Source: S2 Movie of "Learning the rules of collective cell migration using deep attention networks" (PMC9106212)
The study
The authors film cultured sheets of three cell types (HUVEC endothelial cells, MDCK kidney epithelial cells and MDA-MB-231 breast cancer cells), track every nucleus, and train neural networks on the tracks to ask which neighbours matter when a cell turns.

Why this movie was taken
It is the representative recording of MDCK-II (dog kidney) cells, with no drug treatment mentioned. Cells were seeded in silicone stencils on collagen-IV-coated glass and grown to a confluent layer; the stencil was removed before imaging. Single panel: phase contrast in grey, nuclei overlaid in red. The caption says the nuclei are fluorescently stained; for some MDCK data the nuclear signal was instead predicted from phase images by a neural network, so which applies here is not fully certain. The caption gives 10x magnification. The printed clock runs from 0 to 1400 min over 71 frames, so about 20 min per frame. Scale bar 300 µm.

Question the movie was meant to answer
How do the cells of a confluent MDCK sheet move over time, and how does each cell's motion relate to that of its neighbours?

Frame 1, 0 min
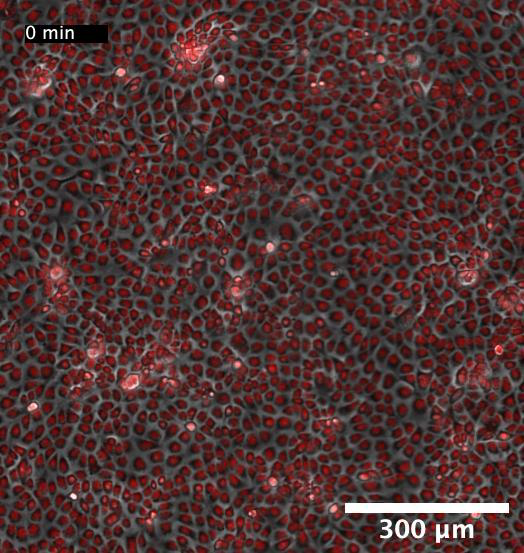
MDCK-II cells form a kidney epithelium in which each cell plays two roles: it crawls on the collagen IV through integrins, actin protrusions and myosin contraction, and it is tied to its neighbours by E-cadherin junctions and tight junctions. In other work on migrating epithelia, cells extend cryptic lamellipodia beneath the cell ahead, oriented through intact adherens junctions (PMC8784505), so direction can spread from cell to cell, while crowding slows motion and division and extrusion adjust cell number. The experiment asks how much of a cell's next turn can be read from its neighbours, with nuclei as position markers.

The sheet is already confluent: polygonal cells, mostly about 20 to 25 µm across at roughly 1,600 nuclei per mm², meet along continuous borders. No free edge lies in this field, but lifting the stencil probably freed edges beyond it, so cells here may flow past one another or be drawn outward. Density is uneven. Patches of broad cells with large, widely spaced nuclei adjoin crowded patches of small nuclei, some ringed around bright, raised clumps that are probably piled-up or extruding cells. Scattered rounded, bright cells could be in mitosis or dying; one frame cannot separate these. A few cells are stretched, hinting at local tension, but most show no shared orientation, and direction and speed cannot yet be judged.

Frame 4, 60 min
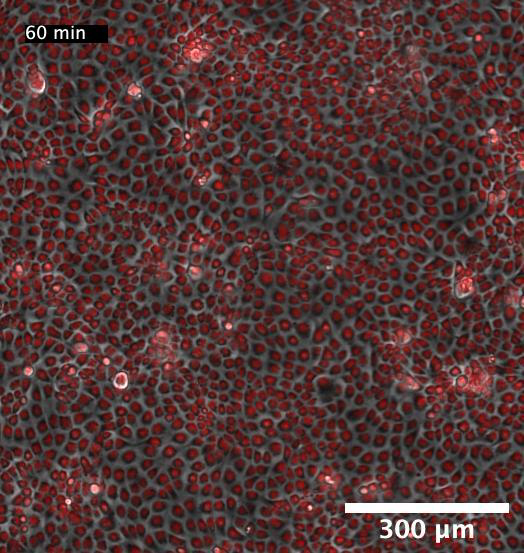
The sheet stays sealed while its cells rearrange from within. Borders remain continuous, but the mosaic of broad and crowded cells is remodelled in an hour. Recognisable raised cells and clumps shift only about 5 to 20 µm, in differing directions, so neither stage drift nor a single field-wide flow explains it. Because some may sit on top of the sheet, they are imperfect tracers of the crawling layer.

Local foci form and dissolve. Left of the large upper clump, elongated cells point at a bright rounded cell by 20 min, and that arrangement fades by 60. In the lower right, cells gather into a new clump while a nearby patch of broad cells becomes more finely packed. This suggests neighbours pulling inward through junctions, as actomyosin rings do around extruding cells in other MDCK work, though actin is not shown. One isolated bright cell shrinks to speckled remnants, so it was probably dying rather than dividing.

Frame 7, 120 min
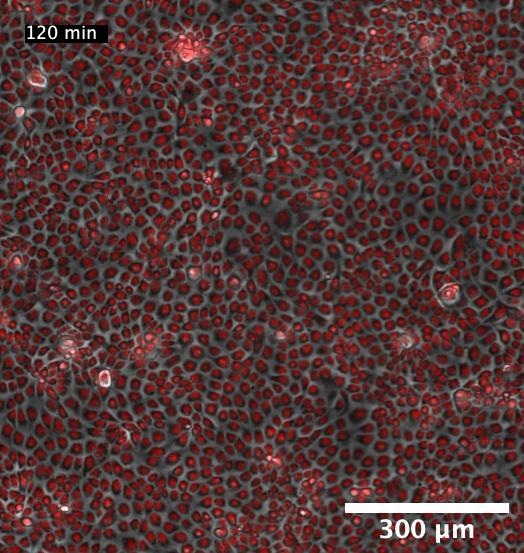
The sheet now shows regional flow, with different parts heading different ways. In the lower half, several raised cells and clumps, including the ringed one near the right edge, shift about 15 to 35 µm toward the left in an hour. A feature just above the centre moves about 20 µm the other way, and others barely move. Opposed streams in an unbroken layer require cells between them to shear and exchange neighbours. Junctional coupling probably makes nearby cells share a heading, though raised cells may only ride on the layer below.

The lower-right clump loosens by 120 min, its nuclei spreading apart, so wholesale extrusion, which the inward pulling might have suggested, now looks less likely than transient crowding. Nearby, small cells become arranged like spokes around a bright cell, consistent with inward pulling or extrusion. Low in the sheet, one bright rounded cell at 100 min is two-lobed by 120, possibly dividing, though fragmentation in death remains possible.

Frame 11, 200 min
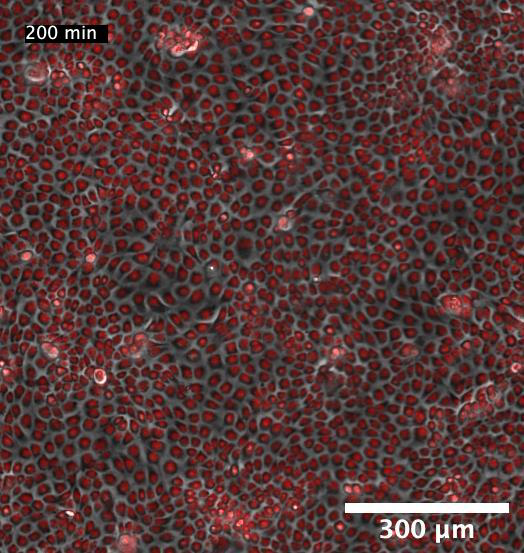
The sheet redistributes its density: cells spread in one region while they pack in others. Left of centre, crowded small cells give way by 180 min to broad, stretched ones. A clump on its lower-left side shifts about 30 µm left, while a rounded cell on its right side moves about 30 µm the other way. Such divergent flow would pull the cells between them wider and flatter, as sealed junctions prevent a gap, though broad cells could also have migrated in. Nuclei meanwhile crowd together in the upper left and near the lower edge, and the central broad patch becomes more finely packed.

Headings are short-lived. The ringed group near the right edge stops its leftward drift and moves about 20 µm down and slightly right.

That rounded cell collapses to a speck after 160 min, so it probably died. Above it, neighbours stay arranged like spokes around a bright cell from 140 to 180 min, when paired bright bodies appear; division and death both remain possible.

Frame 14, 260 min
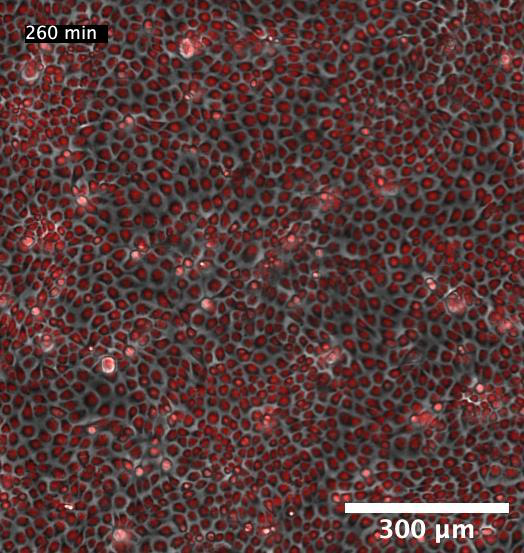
The sheet's streams link into a loose clockwise swirl. Over this hour cells on the left climb at about 15 µm per hour, those above centre run right, those on the right descend and those below centre drift left. Junctional coupling probably lets neighbouring cohorts align around one another, though pull from tissue outside the field is possible. The ringed group near the right edge stays within about 5-10 µm while cells around it descend, so raised bodies need not follow the layer.

The flow also redistributes density. Just below centre nuclei pack from about 1,400 to 2,000 per mm² within the hour, too fast for growth alone. The broad, stretched patch left of centre is partly filled by smaller cells, and cells gather toward the left edge into a tight, partly spoke-like cluster by 260 min, while crowded patches at the lower edge and upper right loosen.

In the lower left, several raised bodies rise together by about 10 to 25 µm, the bright-rimmed one mostly after 220 min, suggesting a local cohort. The large upper clump narrows to one compact rounded body, perhaps an extruded mass pulling together or shedding cells. Near the speck that I took for a dead cell, a rounded body appears at 220 min; that death is now less certain.

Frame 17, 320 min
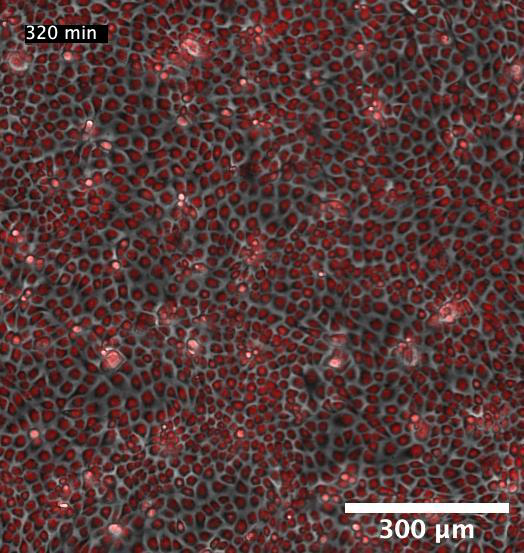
The sheet keeps circulating clockwise, so its cohorts head in different but ordered directions: cells on the left climb at about 17 µm per hour, those above centre run right, those on the right descend and those below drift left. The ringed clump in the upper-left corner drifts about 25 µm up and left, and the bright-edged group at lower right moves about 35 µm mostly downward, while the ringed body at lower left moves only about 10 µm upward. Spinning does not yet widen the tissue: its net area is steady. The spoke-like cluster at the left edge loosens into ordinary mosaic. Below and right of centre, cells broaden beside a densely packed band, so junctional pulling probably stretches some cells as others are compressed.

New foci still arise. A faint patch right of centre becomes a distinct raised clump, suggesting local piling-up or extrusion. In the upper left, one isolated bright, oval cell at 300 min gives way to two bright bodies at 320; they lie about 50 µm apart, far for fresh daughters, so separate rounding or death is at least as likely as division.

The upper clump looks looser again, with nuclei gathered beside it, so its earlier narrowing need not have been a step toward shedding.

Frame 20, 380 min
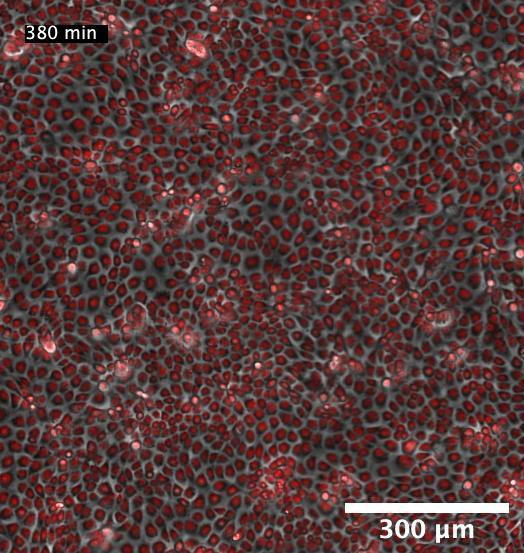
The sheet reverses one of its local streams and packs the cells ahead of it. The ringed body at lower left, which had been drifting upward, moves about 25 to 30 µm down and right, and the broad cells below it give way to smaller, closer-spaced ones while the broad patch above it persists. The underlying cohort probably turned and compressed those cells, although crowded neighbours could also have moved in. The upper-left ringed clump meanwhile keeps rising by about 25 µm, so the turn is regional.

Near the lower edge, nuclei draw into a tight, partly spoke-like cluster that intensifies with little net drift, suggesting inward pulling. A raised body brightens by 340 min near the left edge and persists, probably local piling-up or extrusion. The upper clump becomes compact again, almost in place.

Below the ringed body, a bright rounded cell at 360 min is replaced by a short bright bar at 380. This resembles condensed mitotic chromosomes, but no daughters are visible, so division remains unproven.

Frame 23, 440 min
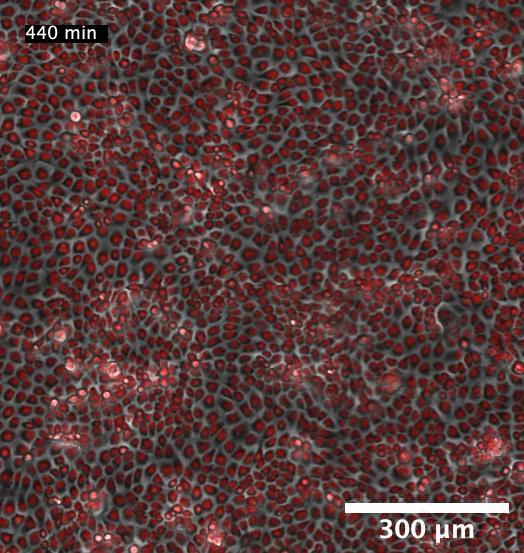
The sheet keeps converting local flow into crowding, most clearly at lower left, where two raised bodies approach each other. The bright-rimmed one moves about 25 µm up and right, while the ringed one halts its rightward drift and slips about 15–20 µm left. Around and below the ringed body, small cells become tightly packed, beside broad cells to the right. Converging cohorts probably compress the cells between them, though division could add to the crowding. The ringed body rounds up sharply by 400 min, perhaps a mass contracting or lifting.

Inward-pulling foci turn over within an hour or less: the spoke-like cluster near the lower edge disperses, one at upper left tightens by 400 min and then loosens, and a new one forms at upper right. The ringed group toward the right loses its raised centre, leaving a curved border beside broad cells.

Near the bottom left, a bright rounded cell gives way to an equal side-by-side pair, probably a division, though fragmentation is not excluded.

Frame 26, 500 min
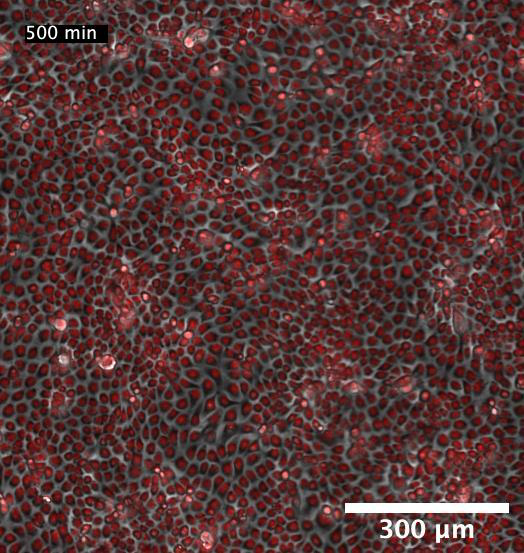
The sheet begins to spread outward as it turns. Cells on the left climb, those at lower left run left, those on the right and upper right run right at about 18 µm per hour and those at lower right descend, so the clockwise swirl gains an outward component. Edges freed by the stencil, outside this view, probably draw cells out; other MDCK sheets released this way also form persistent millimetre-scale vortices (PMC7498264). Yet the field grows denser, from about 1,770 to 1,840 nuclei per mm², so division probably adds cells, perhaps helped by piled-up cells rejoining the layer.

At lower left the compression relaxes. The ringed body and a raised body that had become distinct beside it by 440 min both move about 15-20 µm up and left, while the body above them, which had been converging on the ringed one, rises about 20 µm. The tight cluster to the right of the ringed body persists at 460 min, then spreads, and cells below and to its right become broader and stretched, probably pulled across their junctions. Above this region, nuclei crowd into an elongated cluster.

Elsewhere, the lower-right clump loosens, a broad patch opens below and right of the large upper clump, and a compact focus appears in the upper right by 500 min.

A raised body reappears inside the curved border toward the right by 460 min and then elongates. The loss of its centre that I noted earlier was therefore temporary, perhaps flattening or refilling rather than lasting extrusion.

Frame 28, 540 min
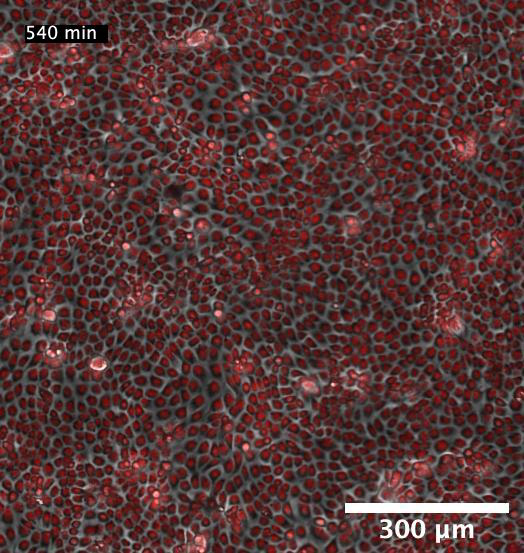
The sheet keeps turning clockwise and spreading, and its lower-left cohort rides this flow outward. Three raised bodies there keep a shared leftward heading, travelling about 15–25 µm, two of them also upward. The elongated cluster to their right shifts about 25 µm the other way and loosens, so cells between are probably being drawn apart through their junctions. A raised cell left of centre rises steadily by about 20 µm while another right of centre moves about 20 µm right and down; these opposed headings fit one rotation rather than unrelated local turns. The field still gains nuclei, reaching about 1,890 per mm² as tissue flows out, so division is probably outpacing loss.

Packing reappears elsewhere. Nuclei gather into a tight focus beside the broad lower-central patch by 520 min and stay there, while cells along that patch's lower side become less stretched. The upper-right focus disperses as a separate one forms nearer the right edge, and a raised clump builds at lower right.

Within the left-hand raised body, bright compact nuclear bodies become prominent, suggesting condensing or fragmenting nuclei, although several piled-up cells could look similar. A dark, nucleus-free spot left of centre may be a thinly spread cell; a small gap cannot be excluded.

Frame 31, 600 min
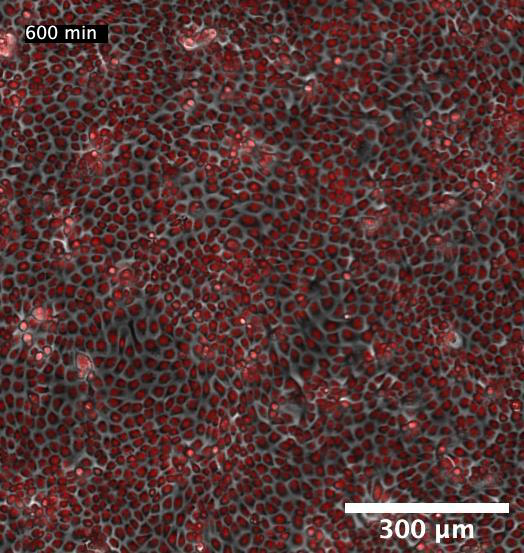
The sheet, turning and widening by about 6% an hour, pulls a patch of cells taut at lower left as cohorts on either side part. The elongated cluster there turns from its rightward drift, rises about 35-40 µm and gathers around one rounded body, while the body below that I have called ringed, now bright-rimmed, slides about 25 µm left, mostly by 580 min. Between them nuclei thin out, cells lengthen toward the rising cluster and a narrow dark slit appears by 580 min and persists. Junctions probably carry this tension; the slit may be a thinned cell or a small opening between borders, which phase contrast cannot separate. The nucleus-free spot left of centre meanwhile fills in, so neighbours probably spread or moved over it.

The bright-rimmed body loses its rim, broadens and then tapers, perhaps flattening back into the layer, though dying is possible.

Elsewhere, a broad, stretched patch opens right of centre as the raised body beneath it disappears by 580 min. The compact upper-right clump disperses, while nuclei gather into a new focus at upper left. Overall density still edges up to about 1,920 per mm², so the stretching is local and cell number keeps pace with spreading.

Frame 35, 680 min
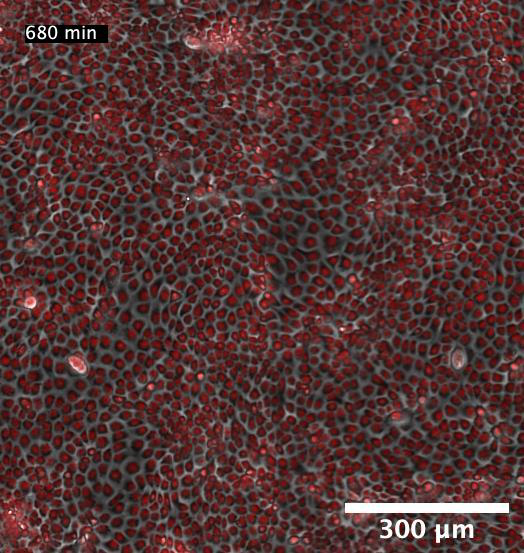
The sheet heals its taut spot and evens out several crowded foci, while the raised masses on it become more compact. At lower left, the narrow slit is gone by 620 min and broad cells cover the spot, so neighbours probably spread over it; this fits a thinned cell or a brief opening, not lasting rupture. The upper-left and upper-central foci disperse mostly by 660 min, and smaller, more evenly spaced cells replace the broad lower-central patch, while broad cells now occupy the centre. Such local swaps are too quick for division alone. Across the field, though, density holds near 1,930 nuclei per mm² while the turning tissue spreads outward by about 5% in area per hour, so division is probably refilling it.

Crowding still builds beside the large upper clump and in the bottom-left corner. Toward the right, a raised body moves steadily about 35–40 µm down as it becomes a sharp-edged oval, probably carried down the right flank of the swirl by the layer below.

The bright-rimmed body at lower left also regains a sharp oval outline and barely moves, so my suggestion that it was flattening back into the layer now looks wrong; it is more likely an extruded or piled-up mass contracting.

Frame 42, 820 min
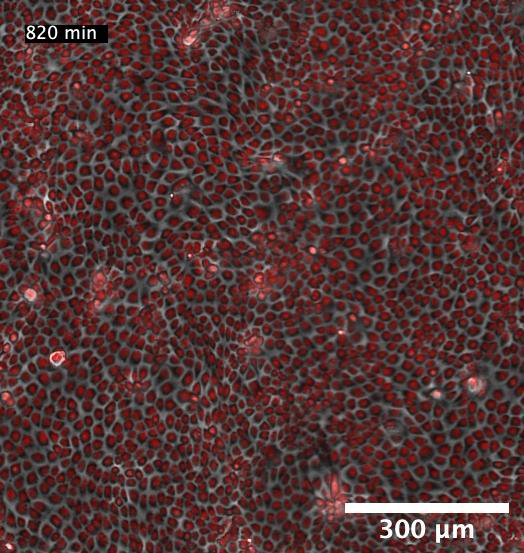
The sheet now flows as one clockwise swirl across most of the field, spreading outward as it turns: cells above centre and at upper right run right at 12-22 µm per hour, those on the right descend, those below run left and those on the left move up and left. Such lasting order suggests that neighbours keep realigning one another, although a pull from distant edges would also organise them.

Within it, foci form where others relax. Left of centre, scattered bright, compact nuclei by 700 min precede an elongated, raised cluster that is prominent by 760 and persists to 820, suggesting cells piling up faster than neighbours spread. Near the lower edge, a spoke-like cluster builds from about 780 min beside broad, darkened cells above it, as inward pulling through junctions would produce, though extrusion is unproven. A central focus at 700 min is gone by 760, and the bottom-left crowding disperses.

The bright-rimmed body at lower left moves about 35 µm left while shrinking from an oval to a compact round form, supporting a contracting extruded mass. The raised body toward the right drifts about 50 µm down and 30 µm right, mostly by 760 min, then slows and loses its sharp rim. The large upper clump narrows, then draws out into a streak beside stretched cells, suggesting local shear or tension.

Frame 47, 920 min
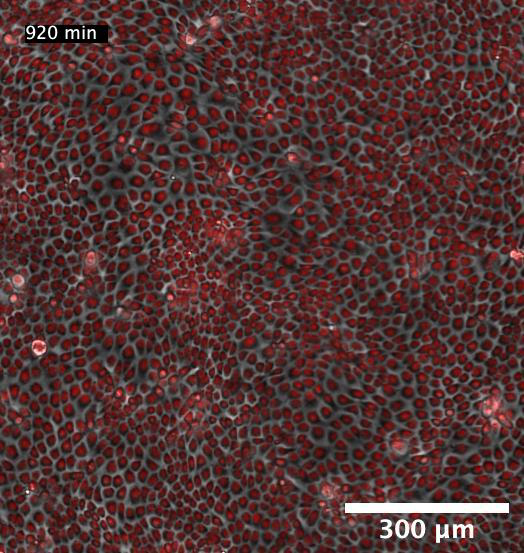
The sheet draws apart toward both sides as it turns clockwise: left cells run left and up at about 20 µm per hour, right cells run right and down at a similar speed, and cells above and below centre slide in opposite directions. Spreading reaches about 7% in area per hour and overall density slips slightly, to about 1,850 nuclei per mm², so outflow is for once ahead of cell addition. At lower left the bright-rimmed body moves steadily about 35 µm left and 20 µm up, keeping its rim, and the two raised structures above it share that up-left heading, so a coherent stream probably carries all three. The elongated one also tightens into a single oval body, consistent with a piled-up mass contracting or shedding cells.

Toward the right, the raised body resumes its drift, about 30 µm right and 40 µm down, and opens into a multinucleate-looking cluster, probably several crowded cells; its earlier slowing was a pause. Below and left of it, a ringed body becomes distinct by 860 min, perhaps piling-up or extrusion.

From about 880 min, small cells pack left of centre while those above broaden and stretch, suggesting junctions distribute strain unevenly, although proliferation could add cells. The lower-edge spoke-like cluster loosens by 920 min almost in place, making its wholesale extrusion less likely.

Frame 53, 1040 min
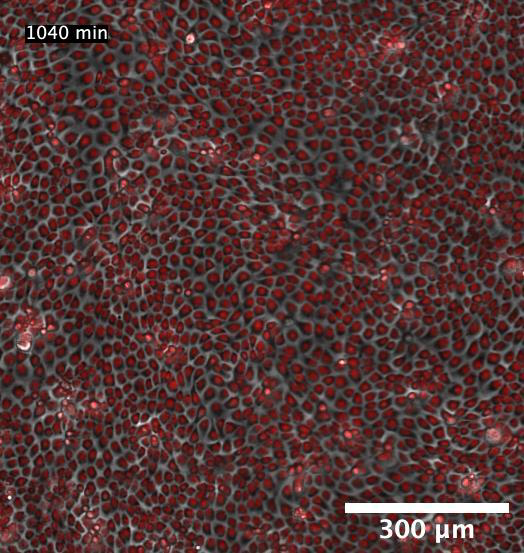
The sheet keeps its clockwise, outward flow, and density changes little overall even though tissue leaves on every side, so division is probably refilling it. Left of centre, the packed small cells spread into an even mosaic, largely by 1000 min, while smaller cells replace part of the broad, stretched patch above; exchange between neighbourhoods, with changing cell area, probably explains this. Above centre, a large cell with a bright border and one nucleus becomes distinct by about 1000-1020 min.

At lower left, the bright-rimmed body moves about 25 µm left, mostly between 960 and 1000 min, then stalls as bright nuclei gather beside it, perhaps a local jam or dying cells. The oval body above rises steadily by about 45 µm and dims after 1000 min but can still be made out in place at 1040, so it probably flattened or lost contrast rather than being shed.

Toward the right, the multinucleate-looking cluster travels about 45 µm almost straight down and tightens again into a round body, while the ringed body beside it fades.

Near the top, a rounded bright cell stays fixed while the layer around it moves right, so it is pinned or barely coupled to the flow; it is probably dead or extruded, since mitotic rounding in MDCK cells is usually shorter.

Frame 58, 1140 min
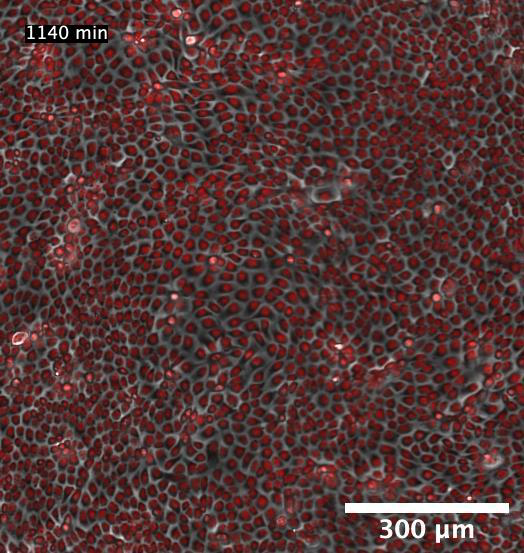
The sheet thins at the hub of its swirl. Cells on the left run up and left, those on the right down and right, all at about 20 µm per hour, and nuclei at the slow centre fall from about 1,740 to 1,530 per mm² as central cells broaden. In other expanding MDCK sheets low density likewise accompanies the vortex (PMC7498264). Above the left side, smaller cells largely replace the broad patch by 1100 min, while cells higher up stretch.

Left of centre, the dimmed oval body brightens again and becomes sharply ringed by 1140 min, while just below it a faint cluster gathers bright nuclei by 1100 and forms a second raised body; the group drifts about 20-30 µm left. Neighbours pulling inward or converging flow could pile these cells up; extrusion is not shown.

At lower left, the gathered nuclei disperse by 1060 min, yet the bright-rimmed body barely moves, so a jam around it no longer explains the stall. Toward the right, the multinucleate-looking body descends another 45 µm, spreading out by 1080 before compacting.

Above centre, the large bright-bordered cell widens and drifts about 25 µm right with one nucleus inside it, favouring a giant flattened cell over a fluid blister. The rounded cell near the top remains fixed, strengthening the dead-or-extruded reading.

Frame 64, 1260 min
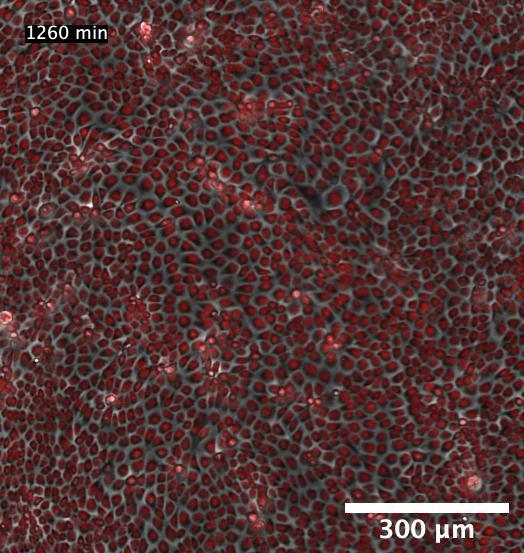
The sheet carries its left side up and left and its right side down and right, the same outward clockwise flow, while focal crowding again relaxes. The bright-rimmed body resumes moving, about 30 µm left and 35 µm up, and the upper of the two raised bodies travels steadily about 50 µm left and 30 µm up, fading. The lower one disperses after 1180 min, arguing against lasting piling-up. Behind them, left-of-centre cells broaden while smaller cells replace much of the broad central patch, as cells drawn apart through junctions would do, though they may also spread actively. Nuclei also pack toward the lower right.

New foci remain brief: one near the lower edge peaks around 1200 min and loosens, while another lower left of centre becomes spoke-like by 1260. Cells also gather beside the fixed rounded cell near the top around 1220–1240 min, then partly disperse.

Toward the right, the multinucleate-looking body moves about 35 µm left and 40 µm down and rounds up, as the flow bends from the right flank toward the bottom. The large bright-bordered cell dims around 1200 min but can be followed throughout, about 50-60 µm across with one nucleus by 1240, so it is very probably a single giant cell rather than a fluid blister.

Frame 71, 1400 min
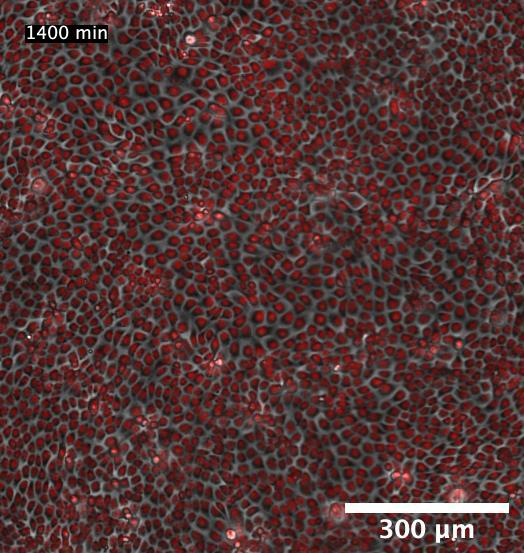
The sheet is still unjammed after 23 hours, and its clockwise circulation persists while its outward spread weakens: cells above centre run right, right cells down, lower cells left, and the left side turns from up-left to mostly up, at about 18 µm per hour. As spreading slackens, density climbs again to about 1,900 nuclei per mm², as continued division would produce. A raised ringed body near the left edge rises about 45 µm, and a bright speck roughly 280 µm below it rises about 40 µm, mostly after 1300 min; both are probably carried by the same stream. The bright-rimmed body has left the field by 1320. At lower right, the multinucleate-looking body pauses until about 1320, then resumes left and down, following the bend of the swirl.

Crowding stays transient. The spoke-like focus below left of centre tightens by 1300–1320 and disperses by 1360, while bright nuclei gather above it by 1400. Smaller cells replace much of the broad left-of-centre patch.

A bright round cell near the lower edge persists from 1300 to 1400, suggesting death or extrusion over mitosis. The giant cell stays recognisable: it is about 60 µm long around a single nucleus near 1320 min, then narrows to an angular outline in which a dull nucleus remains by 1400, so it probably shrinks as neighbours pack around it.

